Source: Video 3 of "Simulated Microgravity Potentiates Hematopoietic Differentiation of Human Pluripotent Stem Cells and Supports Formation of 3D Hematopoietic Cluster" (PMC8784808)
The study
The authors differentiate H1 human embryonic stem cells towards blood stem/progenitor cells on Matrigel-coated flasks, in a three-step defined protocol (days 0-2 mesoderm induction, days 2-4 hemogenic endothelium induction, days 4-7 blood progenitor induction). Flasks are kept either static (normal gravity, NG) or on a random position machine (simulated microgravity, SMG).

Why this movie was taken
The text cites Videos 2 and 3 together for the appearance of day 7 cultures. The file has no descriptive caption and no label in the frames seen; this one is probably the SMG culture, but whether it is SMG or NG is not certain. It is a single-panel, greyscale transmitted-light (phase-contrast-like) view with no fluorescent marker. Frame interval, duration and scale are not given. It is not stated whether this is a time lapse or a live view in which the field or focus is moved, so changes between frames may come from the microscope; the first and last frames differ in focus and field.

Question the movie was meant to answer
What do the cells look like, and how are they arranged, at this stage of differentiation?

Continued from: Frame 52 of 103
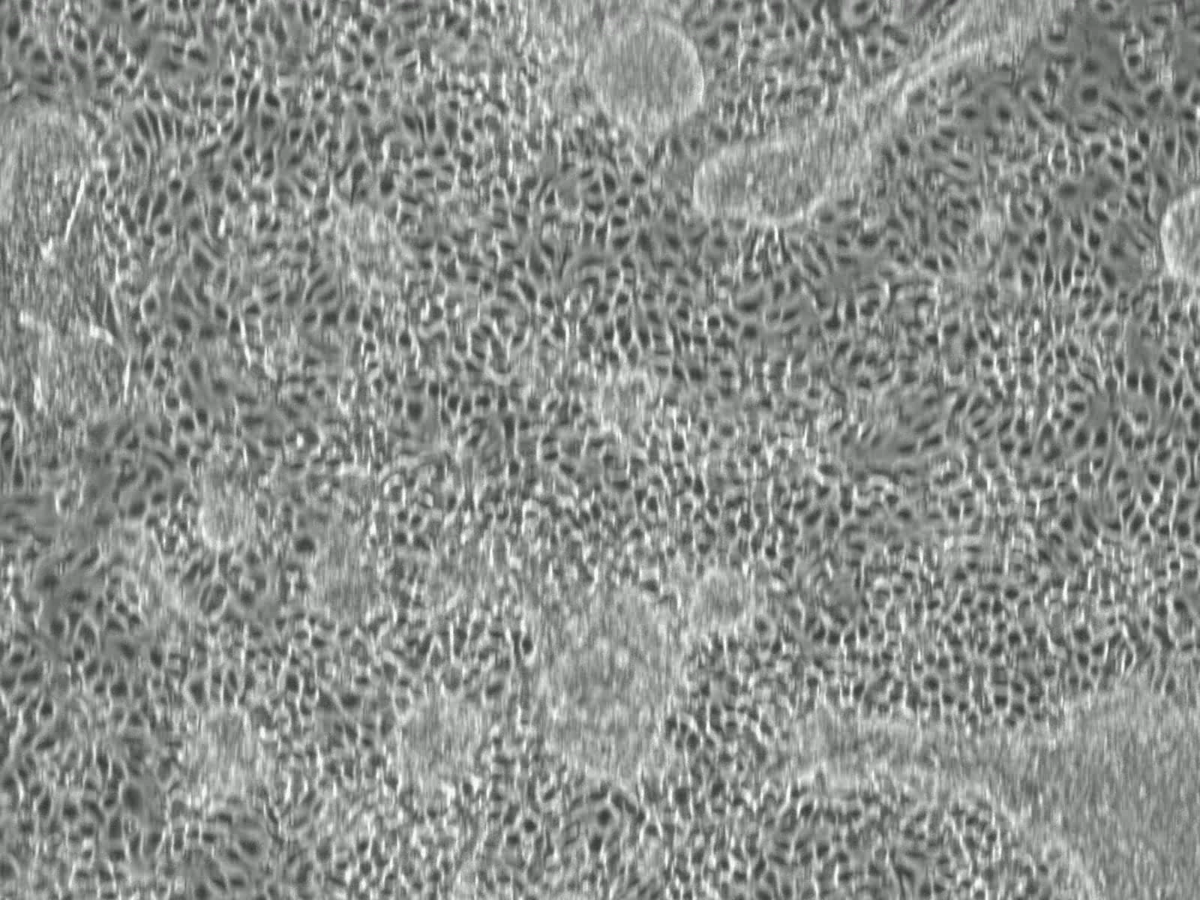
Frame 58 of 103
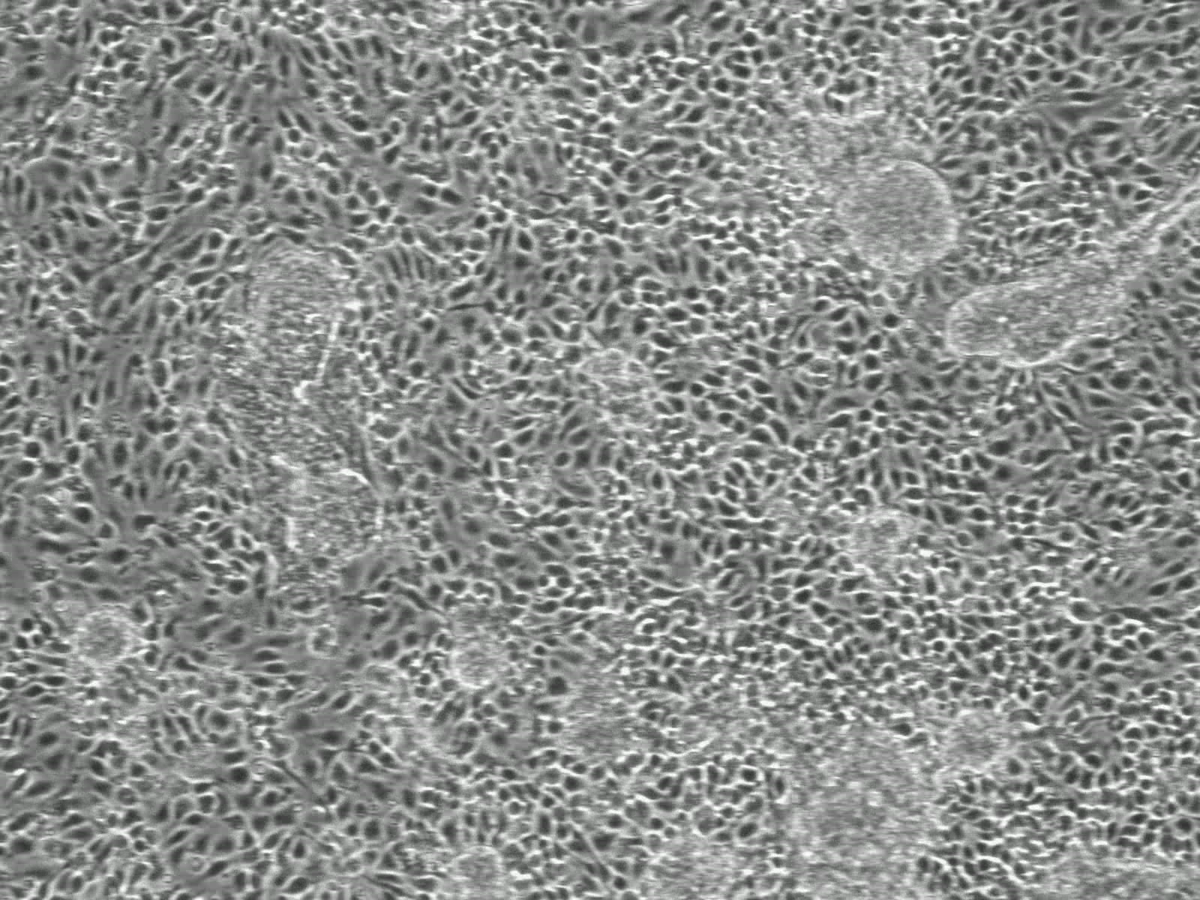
The cells keep their arrangement: the field pauses in focus and then slides on, so this again adds anatomy, not an event.

During the pause, the neck of the elongated mound widens into another compact, finely grained mass, making a dumbbell. Probably cohesive tissue is drawing into two masses and thinning the bridge between them, although two mounds joining would leave the same shape. Spindle cells point toward the blunt end's margin, consistent with pulling.

Beside the dumbbell, many small, round, sharply rimmed cells lie singly or in little groups over spread cells. They hold their places through the pause, so they are probably settled or weakly attached; they could be progenitors, but dying cells would look alike.

The creased area now proves to be a bounded, elongated island surrounded by adherent cells, not the edge of a large lifted sheet. Its creases may be local folds in a compacting, multilayered patch. No budding or release is visible.

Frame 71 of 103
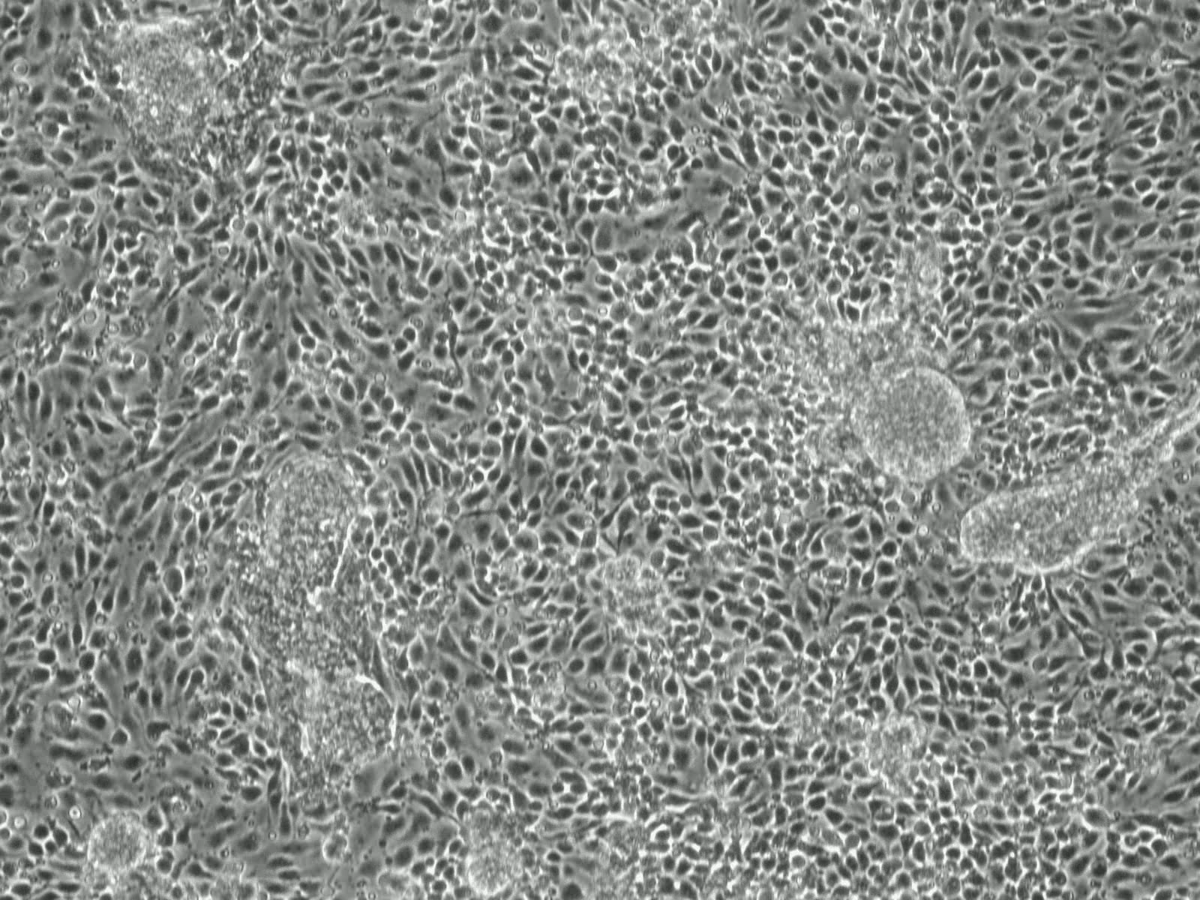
The sheet and mounds hold their arrangement while the focus is raised and returned, and the field then moves to neighbouring culture. One small exception is a pale, loose body beside the creased island. When the field stops after its slide, this body sits over one round cell; within about two frames it is back over the neighbouring cell, while those cells stay put. It probably sways with the medium and settles back, so it is at most weakly held. It could be a progenitor, a dying cell or a fragment.

Above the sheet, the ball and elongated mound keep crisp outlines while the adherent cells blur, which strengthens the reading that they are thick, raised tissue. The creased island loses detail as the focus rises, so it is probably lower. The ball stays finely grained, but the elongated mound and island show coarse, bright grains. My "finely grained" description therefore does not hold throughout: they probably carry rounded cells, though dying cells or debris could look similar.

Several spindle cells fan out from the elongated mound's edge on thin processes, suggesting that it is anchored to the sheet and perhaps pulling on it. Most small ringed cells keep their places, so they are probably settled. The move exposes another granular mound. No budding is visible.

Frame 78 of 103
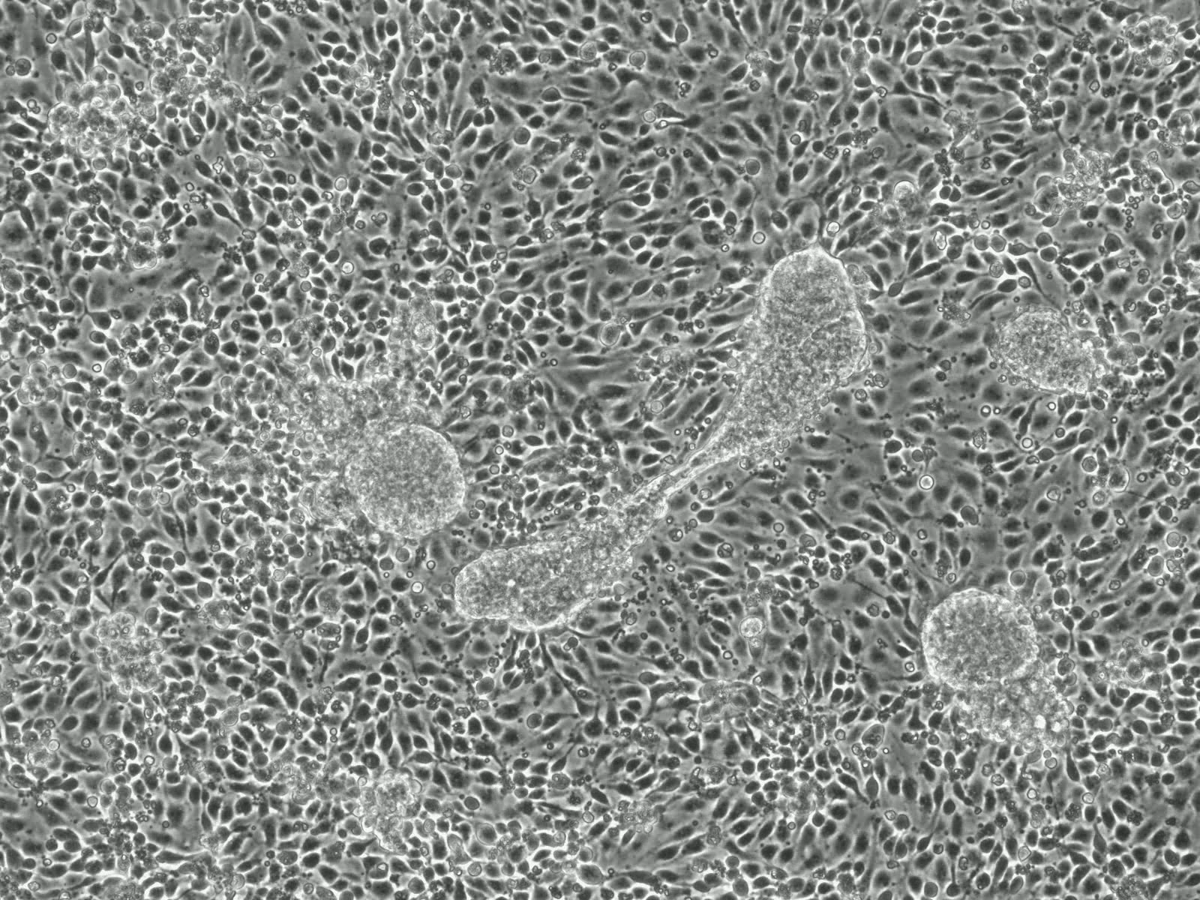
The cells hold their arrangement while the field shifts slightly and then slides along to settle on the whole dumbbell, so this adds anatomy rather than an event.

The dumbbell's two compact lobes narrow into a neck of fine, lengthwise strands, much as the cord beside the large mound carried straight, lengthwise lines. Elongated cells fan from the outer lobe's tip and from the blunt lobe's flank. Together these features strengthen the case for tension: probably adherent, contractile cells compact the lobes while stretching the bridge, though no shortening is seen and two mounds joining remains possible.

A ball lies on each side of the dumbbell. The first, near the blunt lobe, merges on one side with a broad loose heap; the second is the ball seen earlier beyond the large mound, again with its own heap of round, bright cells. The opening ball had no such heap, so the pairing is frequent but not fixed. The heaps might be blood progenitors emerging beside compact aggregates, or cells shed, recruited or dying there.

Flatter, more widely spaced cells lie between the second ball and the dumbbell; perhaps piling up has thinned the nearby sheet, but uneven seeding or growth could do the same. No budding or release is visible.

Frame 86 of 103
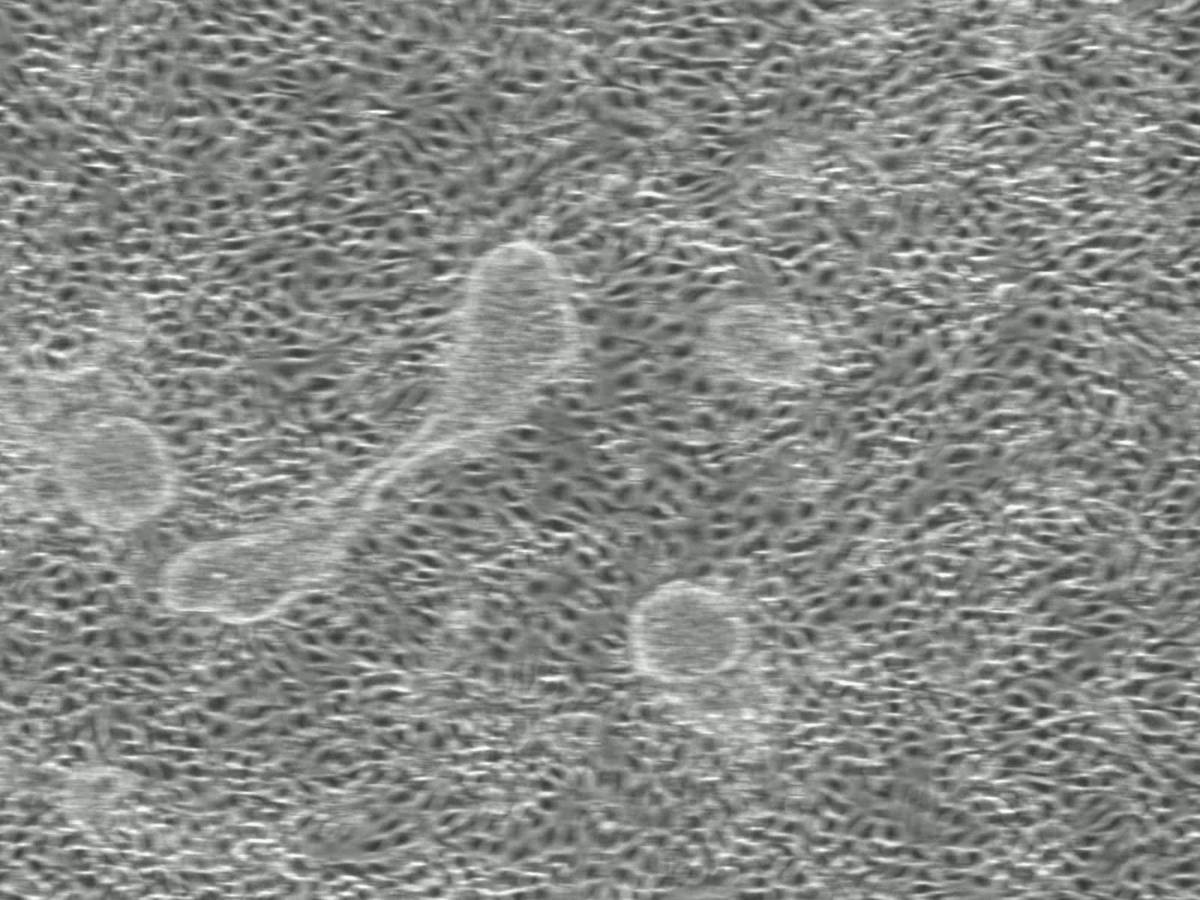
The cells hold their arrangement: the field pauses over the dumbbell, nudging only slightly, then slides sideways, so the lengthwise streaking is motion blur rather than cells aligning.

The dumbbell's lobes and strand-like neck keep their shape and their distance from both balls, with no visible pulling, thinning or joining. That does not decide between contraction and fusion. In other dense cultures, tissue compaction takes hours, and this pause is of unknown length and probably short.

Small ringed cells around the dumbbell keep their places relative to the spread cells through the pause and the small nudges. This again suggests they are settled or weakly attached rather than freely floating, whether they are progenitors or dying cells.

The newly exposed culture beyond the second ball appears to be mostly continuous sheet with no obvious large compact mound, so the mounds may be unevenly distributed. The blur hides any small heaps. No budding or release is visible.

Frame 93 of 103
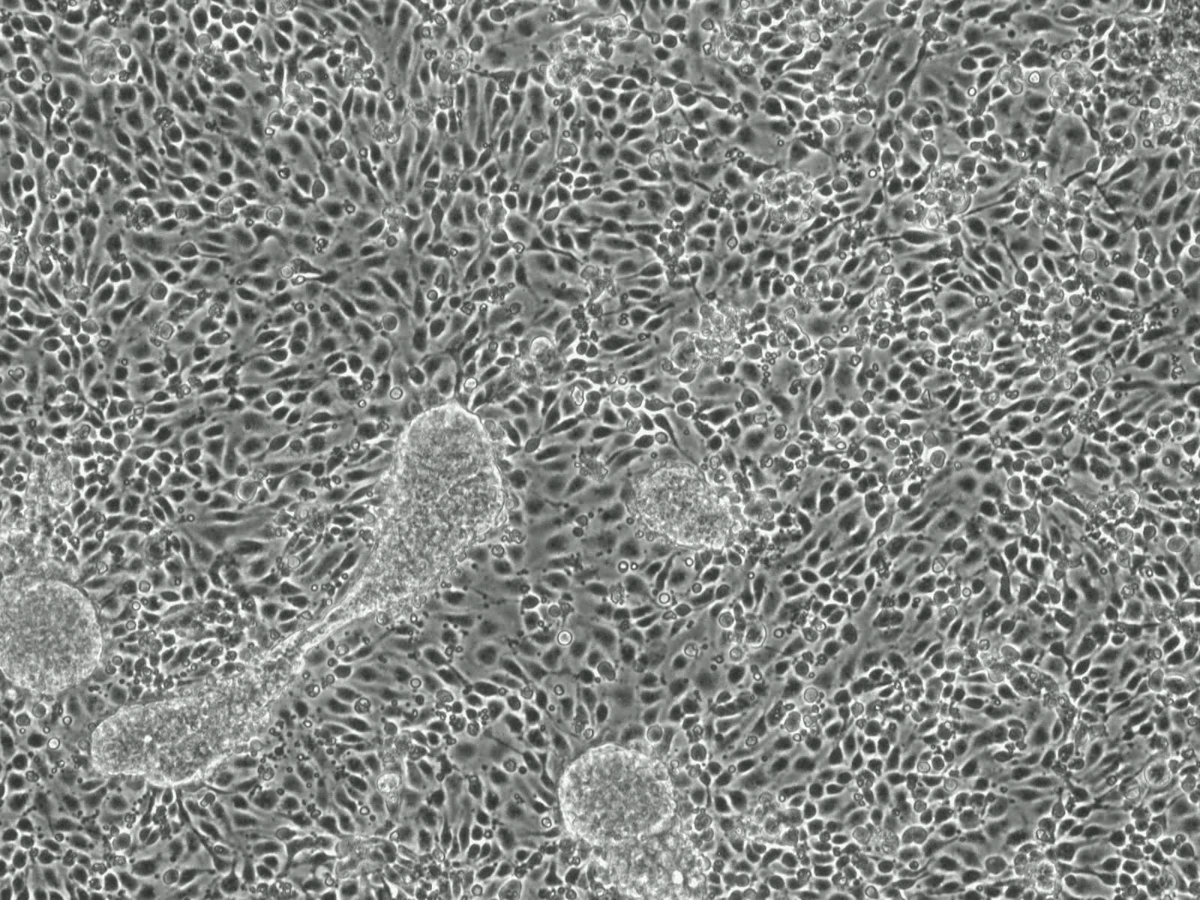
The sheet and mounds hold their arrangement: the field settles in focus over the dumbbell, then slides past its upper lobe. As it settles, one pale, loose body well beyond the dumbbell shifts by about a cell width, from beside a round cell to over it and partly back, while its neighbours stay put. Like the body beside the creased island, it probably sways with the medium, so a few bodies are looser than the settled majority.

The culture beyond has no large compact mound in full view, only part of a granular pile at the margin, but small loose heaps of round, bright-edged cells are scattered over its sheet. Loose heaps therefore form without a compact aggregate beside them, so heaps this common could meet balls by chance. Scattered heaps would suit blood progenitors arising at many local sites in hemogenic endothelium, though local crowding or clustered dying cells could also explain them.

Between the dumbbell, the second ball and a lumpy-edged oval mound, the adherent cells are flatter and more widely spaced, with small dark granules among them. Probably neighbouring aggregates have drawn in or stretched this sheet, but cell loss or uneven growth remains possible. No budding is visible.

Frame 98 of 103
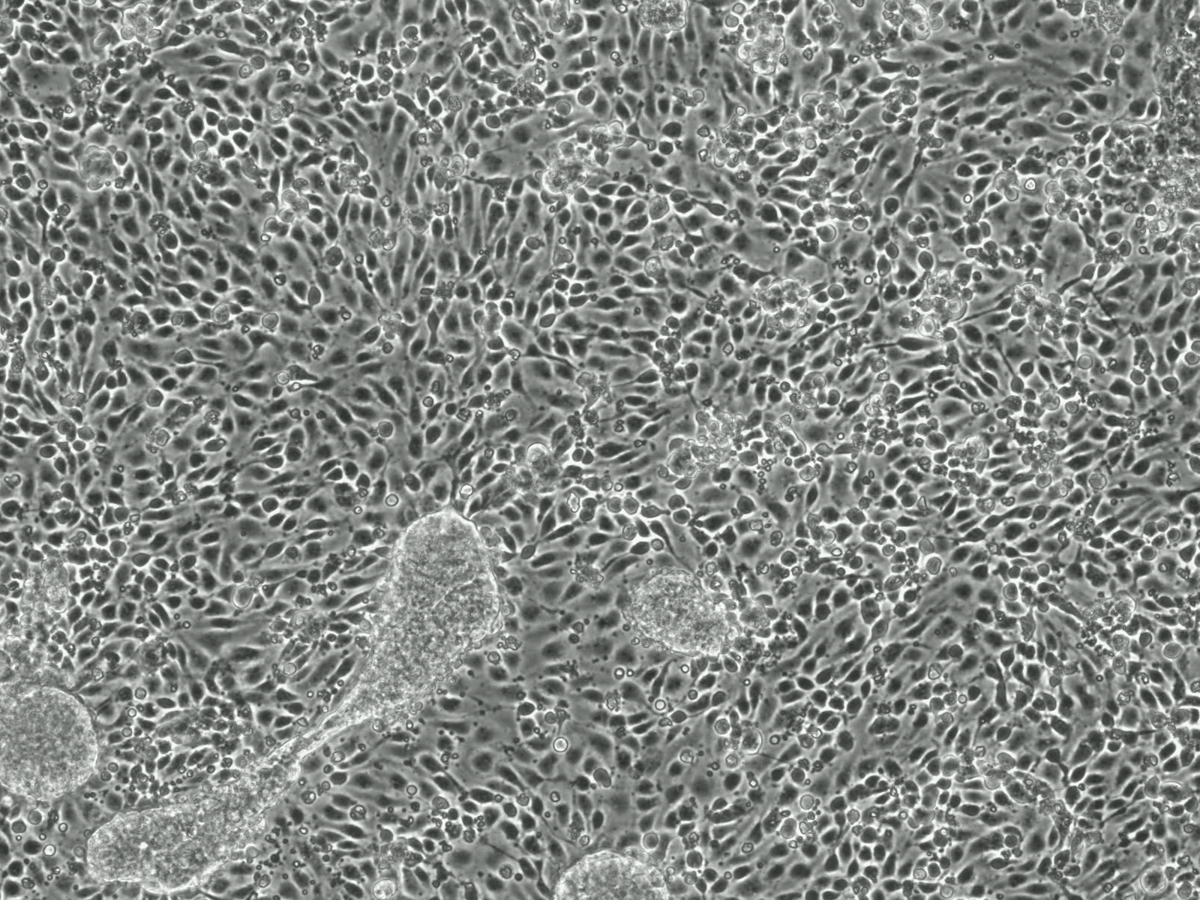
The cells hold their arrangement: the dumbbell, oval mound and both balls shift together without changing shape or spacing, so the field is sliding slowly over a standing culture. The small ringed cells between the dumbbell and the oval mound move in step with the spread cells beneath, again suggesting they are settled or weakly attached.

The newly exposed culture carries more loose heaps of round, bright-edged cells, some beside flatter, spread cells. The heaps are concentrated in a broad zone beyond the compact mounds and are sparser on the dumbbell's side, so "scattered" in my last note was too even a description. Such a zone would suit a local area of hemogenic endothelium releasing its progeny at many sites, but it could equally reflect regional crowding or cell death.

Faint creases cross the dumbbell's upper lobe, and elongated cells converge on its tip. Probably its surface has buckled as the tissue compacted, though no contraction is seen. No budding or release is visible.

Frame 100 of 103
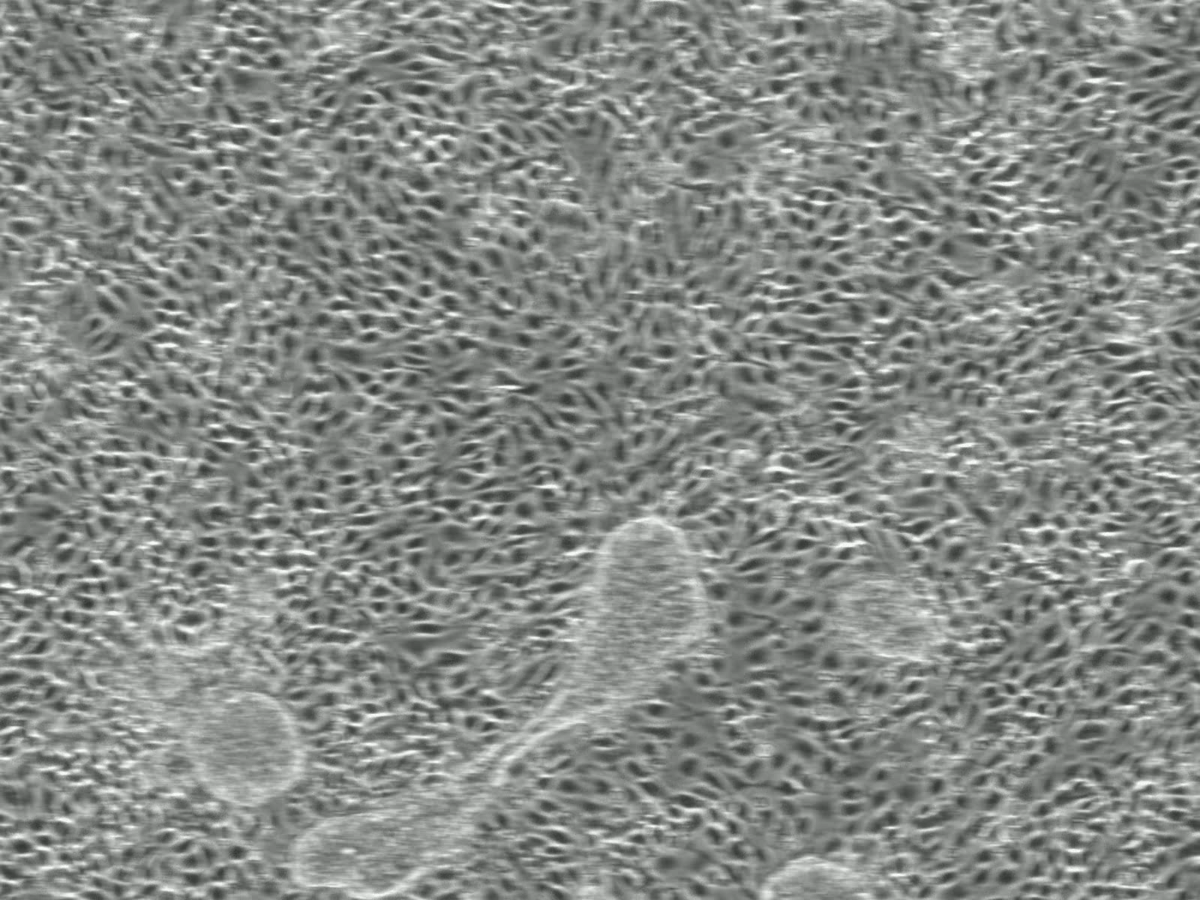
The cells hold their arrangement: they stay still for a moment, then the field slides back toward the first ball. The dumbbell, oval mound and both balls move together with unchanged spacing, so the lengthwise streaking is motion blur, not cells aligning.

Before the slide, the sheet differs on the two sides of the dumbbell's upper lobe. Toward the oval mound its cells are flat and widely spaced, whereas on the opposite flank they are crowded, with elongated cells running toward the neck and a small group of round cells close by. That unevenness fits my guess that the sheet between neighbouring aggregates is stretched or depleted, since a single lobe pulling equally all round should thin both sides. Uneven growth or cell loss could still explain it.

The lobe also ends in a small point where elongated cells attach, probably a site of anchorage under tension. No contraction, budding or release is visible.

